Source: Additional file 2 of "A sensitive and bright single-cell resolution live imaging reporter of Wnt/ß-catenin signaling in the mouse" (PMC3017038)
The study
The authors made a transgenic mouse line, TCF/Lef:H2B-GFP, in which six TCF/Lef response elements and the hsp68 minimal promoter drive a nuclear histone H2B-GFP fusion, and examined where and when it is expressed in embryos and postnatal tissues.

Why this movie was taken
To follow individual reporter-expressing cells in the visceral endoderm of a live embryo dissected at E5.5 and cultured. The embryo is hemizygous (Tg/+); littermates are also in view. Green is H2B-GFP in nuclei, marking cells with current or recent Wnt/ß-catenin signaling. Coloured spheres are Imaris tracking marks on individual cells; yellow spheres joined by red lines are four cells chosen as references for position and distance. Single view of rendered 3D spinning disc confocal stacks, registered over time (black areas at the edge are outside the image). Stacks are about 15 to 16 min apart; the printed clock runs from 0 to about 9 h 30 min. Scale bar 30 µm.

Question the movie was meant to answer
What do individual reporter-expressing visceral endoderm cells do over several hours, and how do their positions compare with those of their neighbours and the reference cells?

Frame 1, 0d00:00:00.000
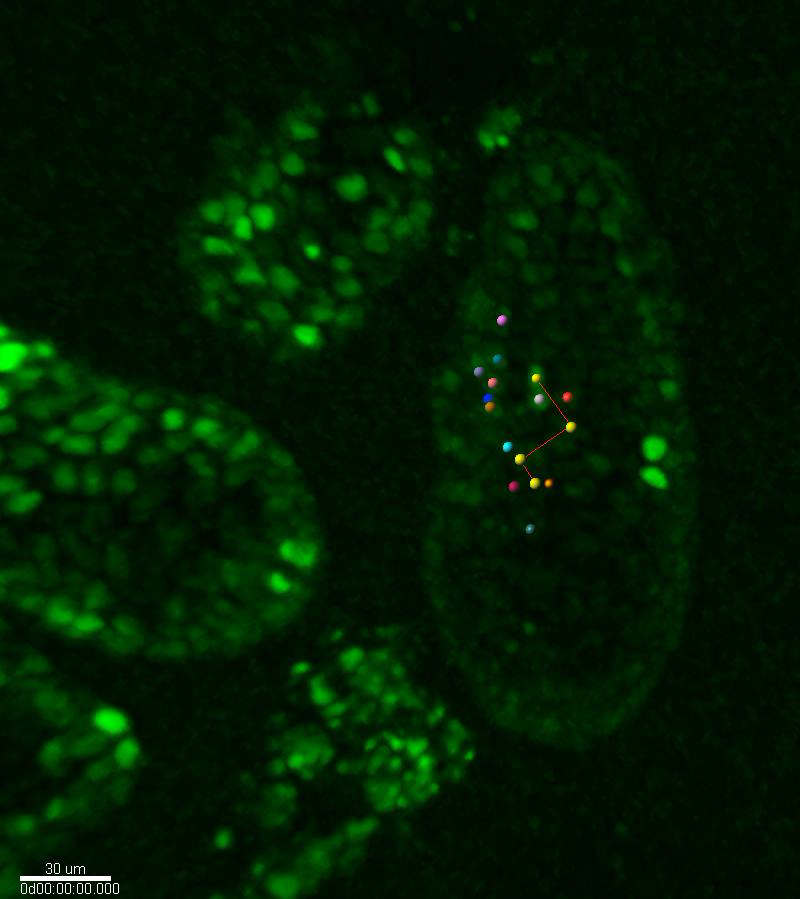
The embryo under study is an E5.5 egg cylinder: a single-layered visceral endoderm wraps the epiblast distally and the extraembryonic ectoderm proximally. This outer layer helps transport nutrients and sends patterning signals to the epiblast. From other work, its cells rearrange around this stage, and distal/anterior visceral endoderm migrates to help set the anterior-posterior axis, while Wnt signaling contributes to posterior identity.

When Wnt stabilises β-catenin, it enters the nucleus and activates TCF/Lef target sites, here driving H2B-GFP. Because the fusion protein is built into chromatin and is long-lived, a bright nucleus records current or recent signaling, and daughters can inherit the label.

At the start, reporter level differs sharply between cells. Most nuclei in the tracked embryo are dim, while two neighbours on one flank stand out; they could be recent sisters, but one frame cannot show this. Littermates have many brighter nuclei, again unequal. Since the litter comes from a hemizygote crossed to wild type, carriers should share one transgene dose, so stage and signaling history are likelier reasons. The tracked cells lie clustered along the opposite flank and mid-face, near the four linked references. Following them will test whether reporter-expressing cells keep their neighbours, divide or disperse; no movement can be judged yet.

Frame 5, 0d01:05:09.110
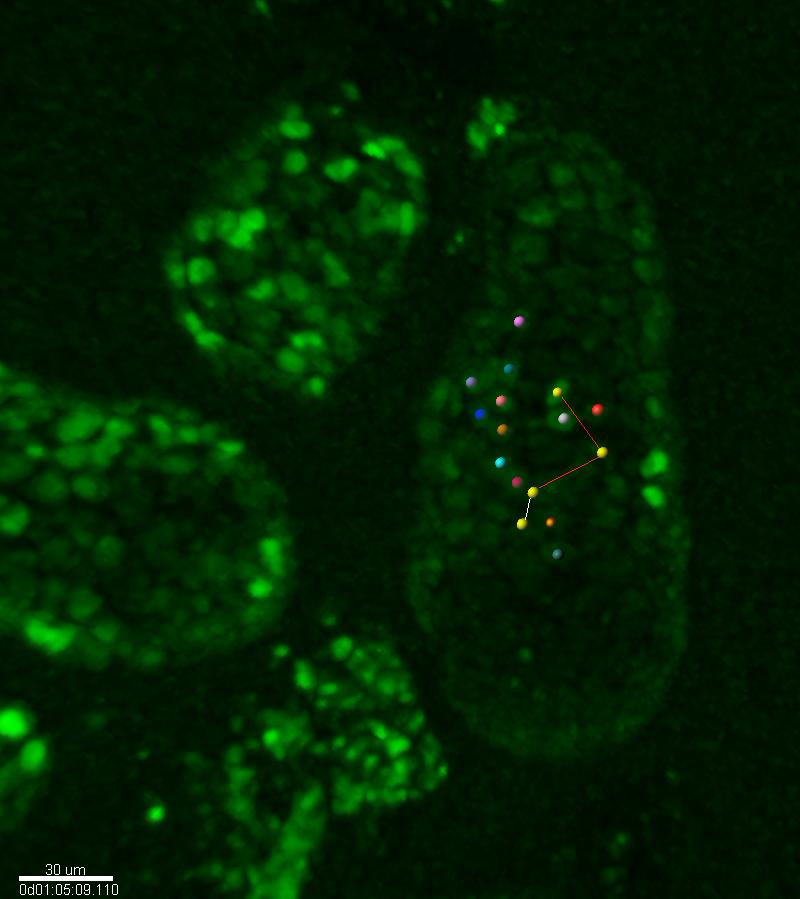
Over the first hour, the visceral endoderm cells rearrange locally while staying together as a sheet. Along the reference chain, the two longer links stretch from about 19-20 µm to 24-26 µm, and the short link swings round. One tracked cell that began nearer the rounded, presumably distal, end than the third reference cell now lies on its other side. Most of this reordering falls between about 16 and 50 min; positions then largely hold.

Whole-embryo drift or tilt could widen spacing, but reordering of adjacent cells is harder to explain that way. It suggests cells remodelling junctions and exchanging neighbours, though depth overlap or a tracking error could mimic it. Two tracked cells that overlapped at the start (under 3 µm apart) now sit about 9 µm apart; they may have lain at different depths or be separating sisters, but no division is seen.

The bright flank pair stays adjacent, roughly 10 µm apart, and brighter than its neighbours, as expected for stable H2B-GFP. Cell mixing is therefore uneven so far.

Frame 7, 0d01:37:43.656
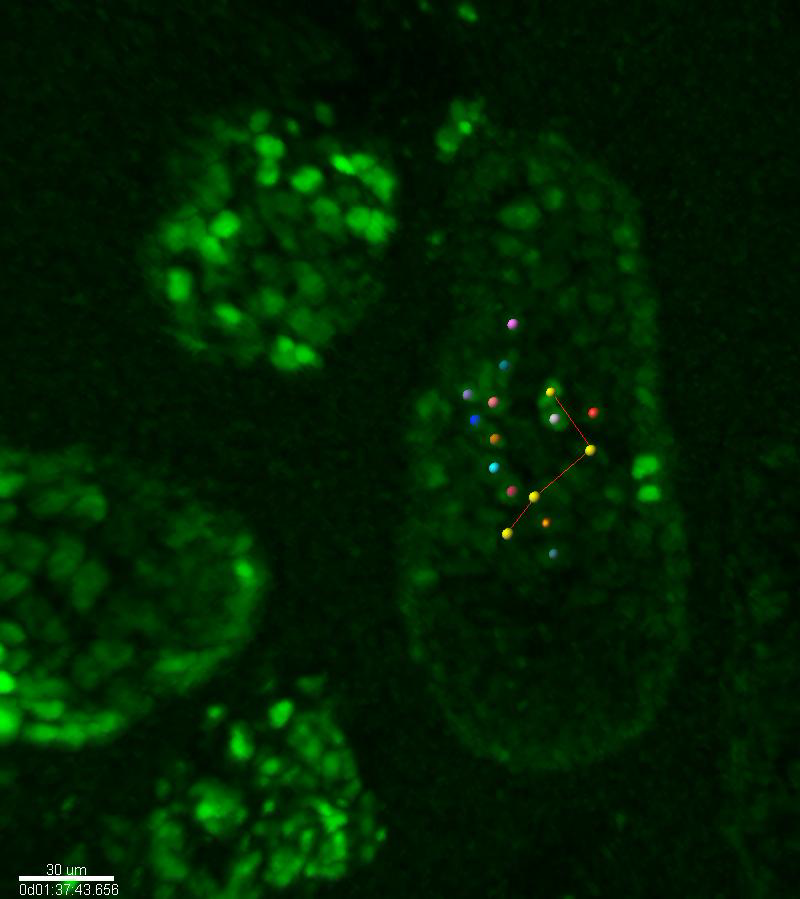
The visceral endoderm sheet shifts more slowly now: most tracked cells keep their neighbours while one cell at the distal end of the cluster works its way outward. The fourth reference cell moves away from the third over both intervals, from about 11 to 12 and then 14-15 µm, and also separates from its other tracked neighbour, which barely moves. This directional, single-cell displacement fits junction remodelling or crawling within the sheet better than whole-embryo drift, though a cell changing depth on a curved surface could add to it. The two longer reference links shorten slightly to 22-23 µm, so the earlier stretch was not the start of general spreading.

The bright flank pair remains adjacent, now about 8 µm apart, with no division visible; the small approach could be nuclear movement or tilt. The neighbouring littermate's bright tip nuclei drop from view as different nuclei appear, probably because that embryo has rolled, not because Wnt reporter was lost within 16 minutes.

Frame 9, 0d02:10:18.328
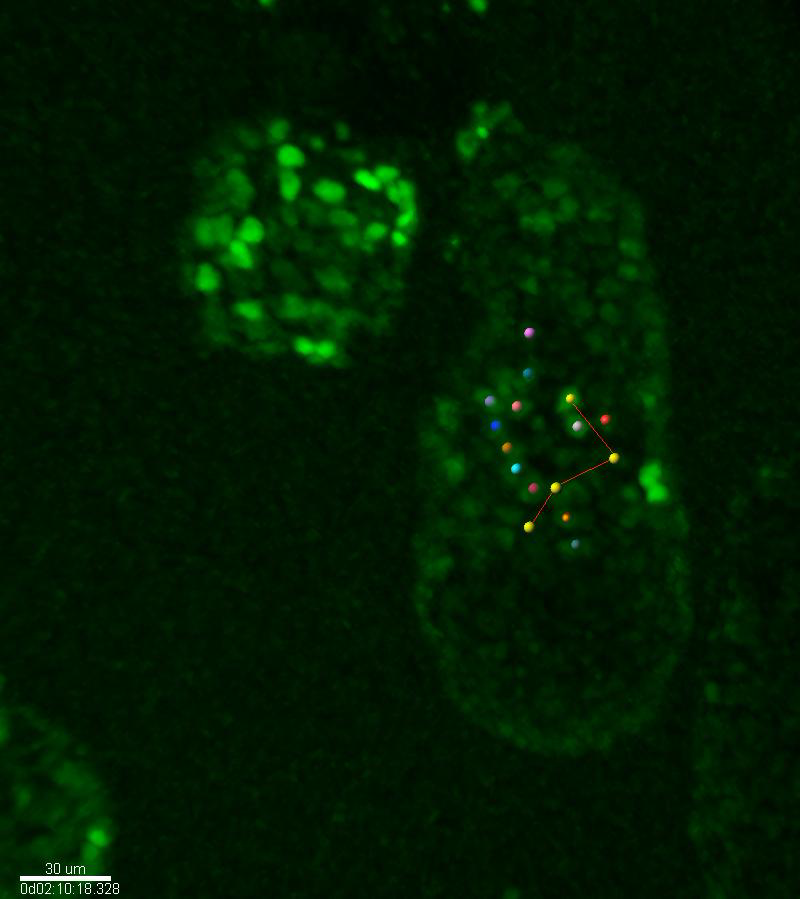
The visceral endoderm now moves more as a coordinated patch than as single cells. The most distal tracked cells, including the third and fourth reference cells, shift together by about 4-5 µm proximally relative to the second reference cell and largely keep their order. This would fit neighbours sliding through gradual junction remodelling, although tilting of a curved surface could contribute. One proximal pair converges, from about 12-13 to 9 µm, so some local rearrangement continues.

The fourth reference cell first extends its separation from the third to about 18 µm, then returns to about 16 µm. That weakens my earlier reading of sustained directional movement.

The bright flank nuclei draw closer again, to about 5-6 µm, and now overlap in projection. No division is visible; nuclear movement or tilt is more likely. Their reporter remains well above their neighbours', as stable H2B-GFP would predict. The littermates leaving view reflect shifting between embryos, not lost signaling.

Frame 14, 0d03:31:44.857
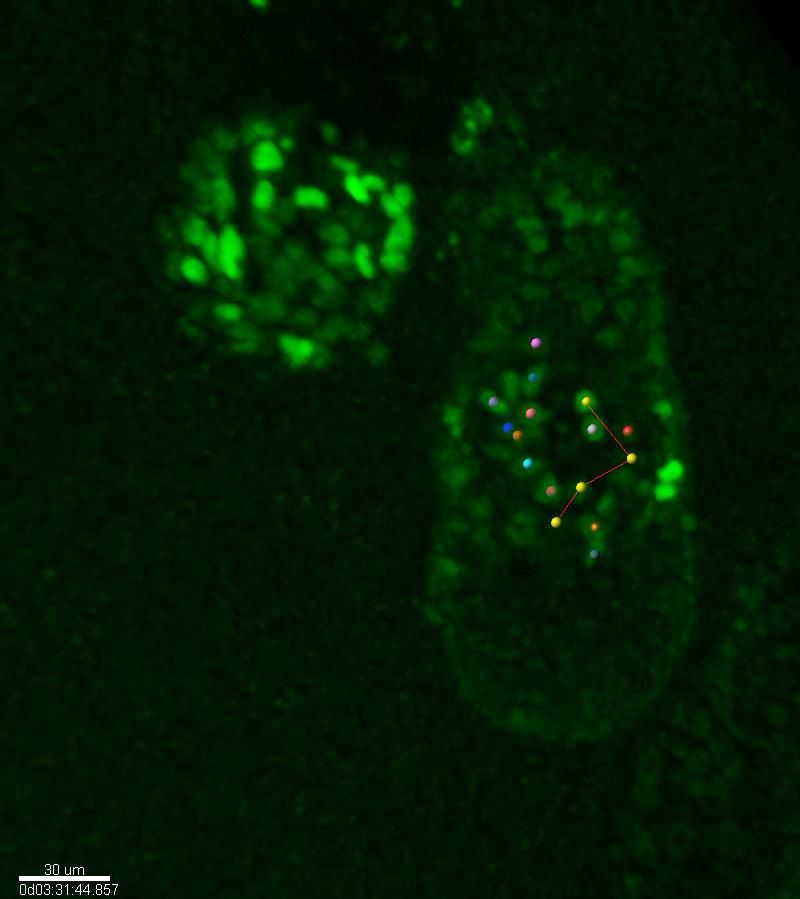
The visceral endoderm keeps making small, partly reversible rearrangements while its tracked cells stay together as a patch. The third and fourth reference cells come within about 10-11 µm by 2 h 43 min, stay close for half an hour, then part to about 14 µm. Their neighbour distance therefore fluctuates, as expected if junctions and nuclei shift back and forth, though tilt may contribute. The more distal cells move sideways toward the bright pair's flank more than the proximal cells do. Part of this is the whole egg cylinder tilting, so only a few micrometres can be assigned to the cells. Two cells in the opposite column close from about 11 to 4 µm over the last 33 min, probably local packing or depth overlap.

The bright flank nuclei part again to about 7-8 µm, so their earlier approach was reversible. With no division seen and both nuclei still strongly labelled, they remain close neighbours; stable H2B-GFP cannot show whether Wnt signaling continues.

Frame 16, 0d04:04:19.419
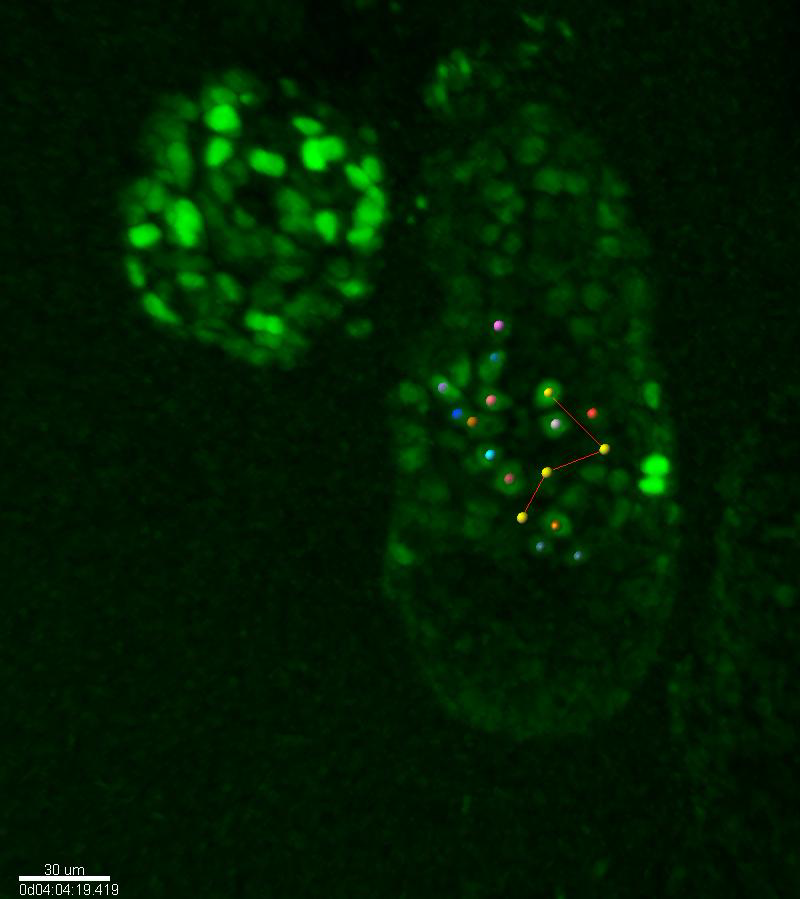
A tracked visceral endoderm cell at the distal edge of the patch has probably divided. Its single mark is replaced by two matching marks at 3 h 48 min, about 9-10 µm apart, which separate to about 12-13 µm by 4 h 04 min. At 3 h 32 min label around the single mark forms a narrow bar along the embryo's long axis, as a metaphase plate seen edge-on would, and the daughters separate roughly at right angles to it. That favours division over a tracking relabel, though the label is weak and another nucleus lies close. The daughters lie roughly across the long axis, in the sheet, and both keep weak labelled nuclei. Because H2B-GFP is inherited with chromatin, this labelling does not require renewed Wnt signaling.

Around them, the patch holds together. The reference links lengthen by about 1-3 µm, mainly in the second interval, and the recently converged opposite-column pair parts to 11 µm, then returns to about 6 µm, so that rearrangement was reversible.

The patch moves away from the flank pair in projection as the embryo outline widens, which rolling or a depth shift could produce; clearer dim nuclei therefore need not mean rising Wnt activity. The bright pair stays together without visible division.

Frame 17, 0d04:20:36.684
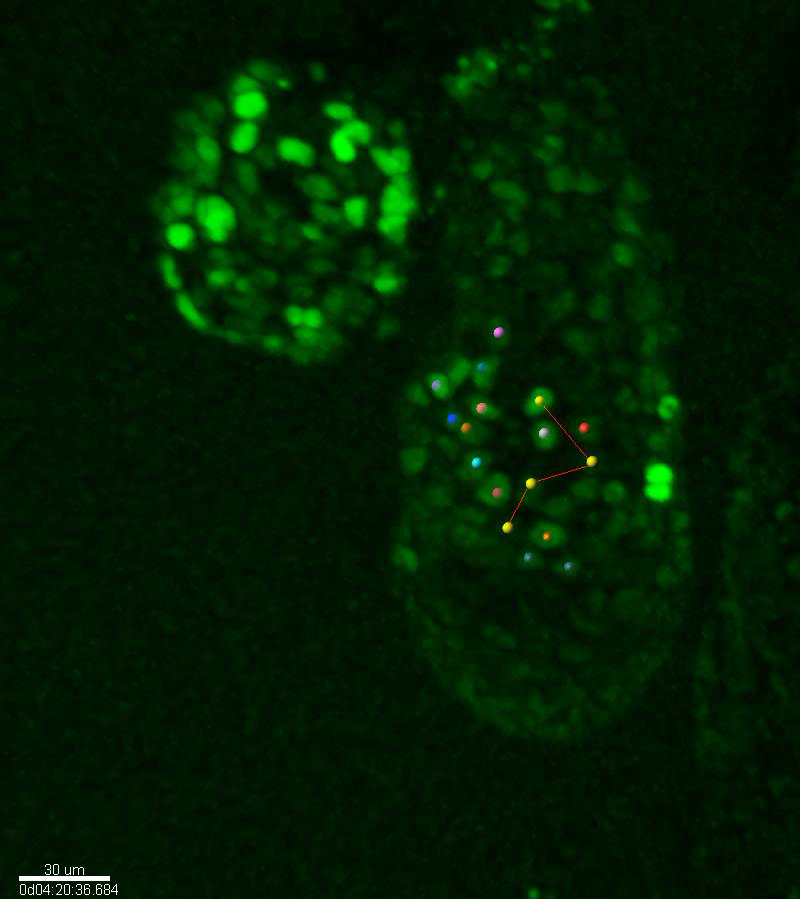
The visceral endoderm patch holds its arrangement over this interval and moves as a coherent sheet. The three reference links stay at about 26, 21 and 16-17 µm, so these cells are not spreading or exchanging places measurably. The patch shifts about 4-6 µm away from the flank pair and toward the distal end, while the embryo's outline shifts the opposite way. That opposition fits the egg cylinder rolling about its long axis better than migration.

Rearrangement is limited to the proximal edge, where two tracked neighbours converge from about 20 to 16 µm, within the range of earlier reversible fluctuations. The presumed daughters remain about 13 µm apart, so their initial rapid separation has slowed, as would be expected once they settle into the epithelium.

More dim nuclei appear distally, probably because a different depth is now sampled rather than because Wnt signaling has risen within 16 minutes. The bright pair stays together, about 6 µm apart and undivided.

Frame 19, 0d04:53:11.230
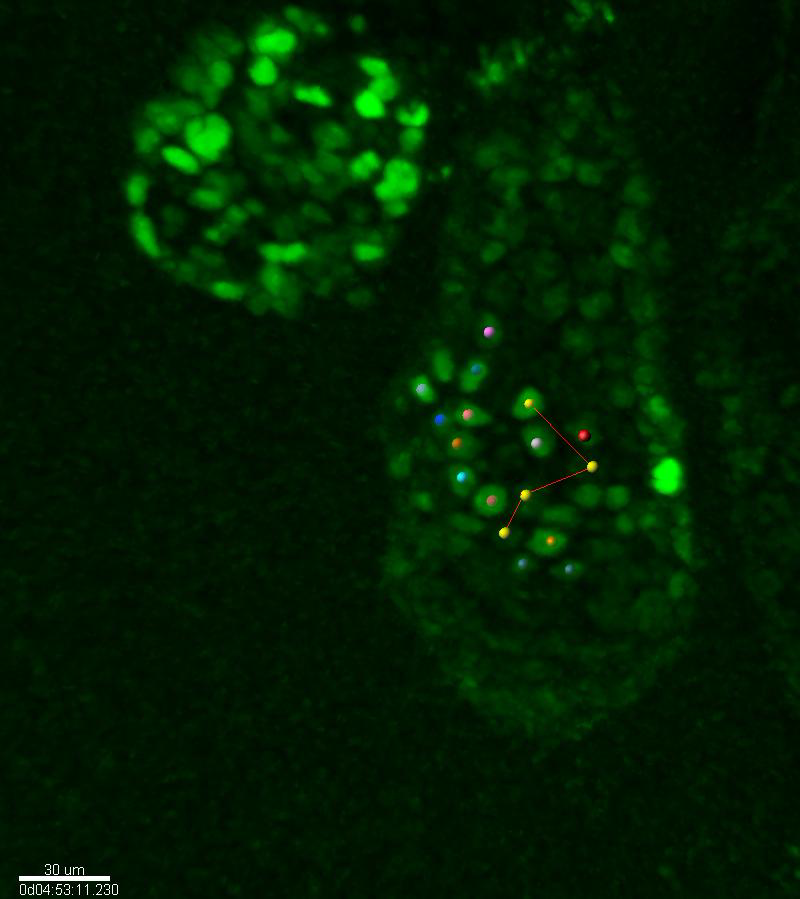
The visceral endoderm patch widens around the egg cylinder while keeping its order along the proximal-distal axis. The column farthest from the bright flank pair moves away from the second reference cell, from about 51 to 56 µm over two steps. The first two reference links lengthen to about 30 and 24 µm, while the third shortens to 14 µm. Rolling or flattening of the curved embryo could contribute, since its outline also widens slightly.

Within that column, the pair that had converged parts steadily, from about 5.5 to 7.6 to 9.4 µm. This fits continuing reversible junction remodelling, with no neighbour lost. The presumed daughters, steady at first, reach about 16 µm apart, so my inference that they had settled was premature.

The patch's labelled nuclei have also brightened gradually, to roughly twice their level at one hour, while the medium and a nearly unlabelled neighbouring embryo stay about as dim. Reporter may therefore still be accumulating through recent Wnt activity, though a patch lying closer to the objective would look brighter too.

The bright flank nuclei now overlap almost completely in projection. Tilt or nuclear movement probably explains this better than fusion or loss of one cell.

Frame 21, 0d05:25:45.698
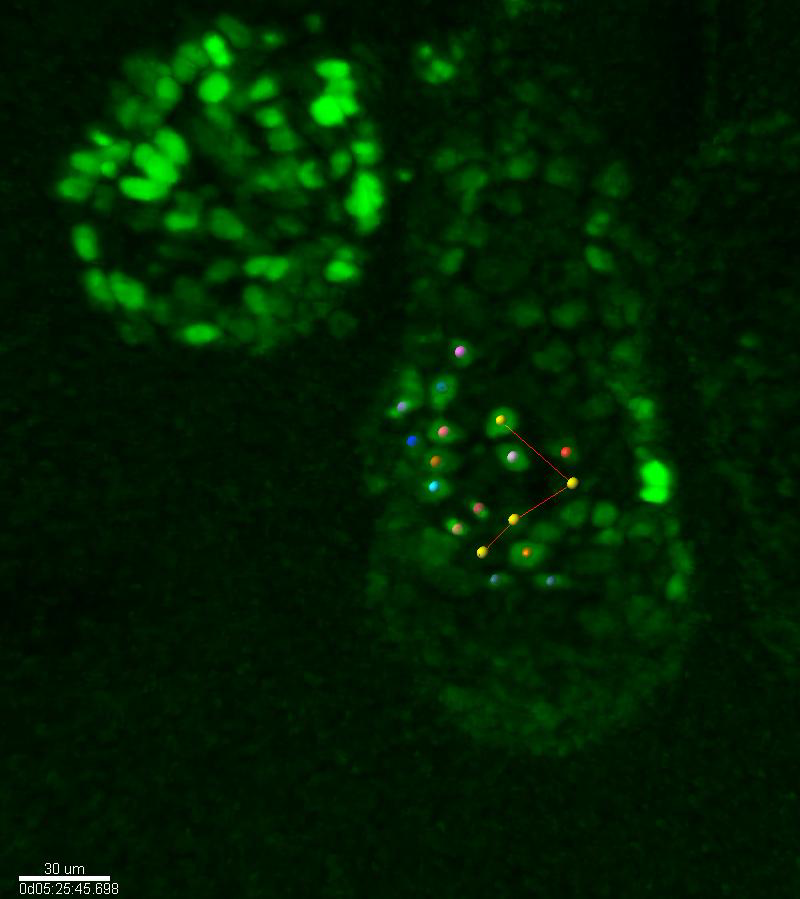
A second tracked visceral endoderm cell divides between 5 h 09 and 5 h 25 min. Beside the third reference cell, one large rounded nucleus is replaced by two small, compact, labelled nuclei about 10 µm apart, lying obliquely to the embryo's long axis. The change in the nuclei themselves makes this stronger evidence than the earlier division. Both daughters carry H2B-GFP, as expected when labelled chromatin is shared out, and they remain within the patch.

The epithelium adjusts only locally. The reference links stay within about 2 µm, while two neighbours just proximal to the division converge from about 11 to 8 µm, already closing before the daughters appear. The earlier presumed sisters drift further apart, from 16 to 18-19 µm, so daughters need not stay tightly paired, though tilt may add to this.

The bright flank nuclei resolve again, about 7 µm apart, supporting overlap rather than fusion or loss. Most of the patch's movement is shared embryo drift.

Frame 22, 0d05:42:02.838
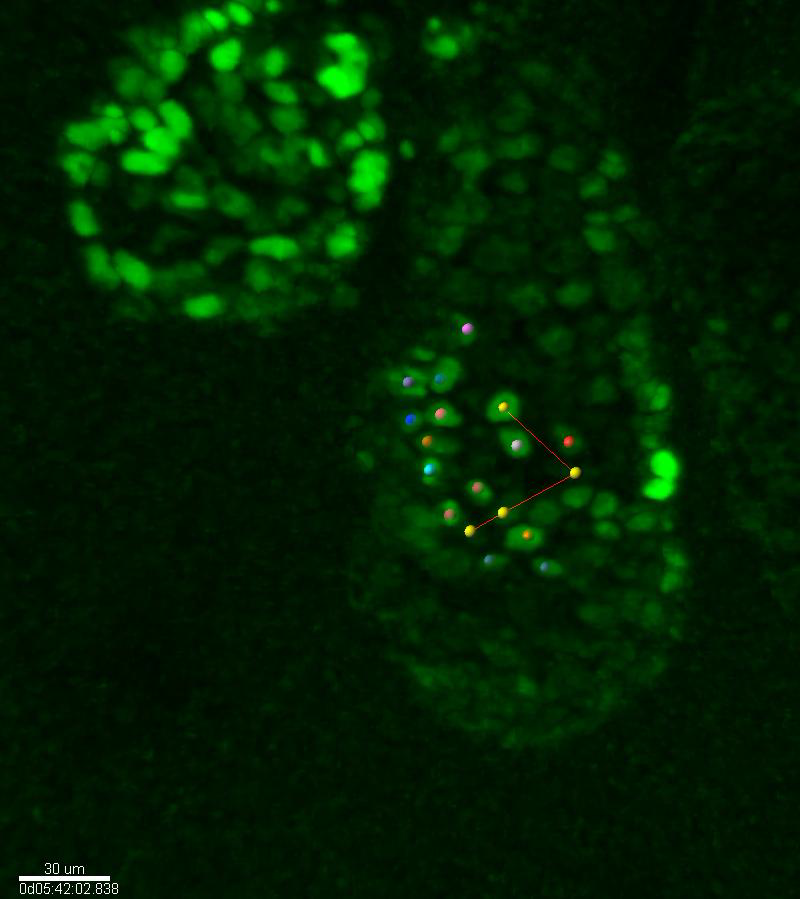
The newly born daughters beside the third reference cell are moving apart and leaving mitosis. Their separation grows from about 10 to 13 µm, and their nuclei, small and compact a stack ago, now look larger and rounder, as expected when chromatin decondenses. Both keep H2B-GFP and stay in the epithelium. The earlier presumed sisters hold at about 19 µm, so their drift has paused.

Another tracked cell, at the outer proximal edge of the patch, may be dividing. Its compact, oblique labelled nucleus is replaced by two thin parallel bars either side of a single mark, which resembles separating chromosomes. Overlapping neighbours could mimic this, and the next stacks should show whether two nuclei form.

The third reference cell shifts away from the second (23 to 27-28 µm) and toward the fourth (15 to 12-13 µm), probably local repacking near the new daughters. The proximal shift of the patch is largely shared with untracked nuclei, so it is mostly drift. The bright flank pair is unchanged, about 7 µm apart.

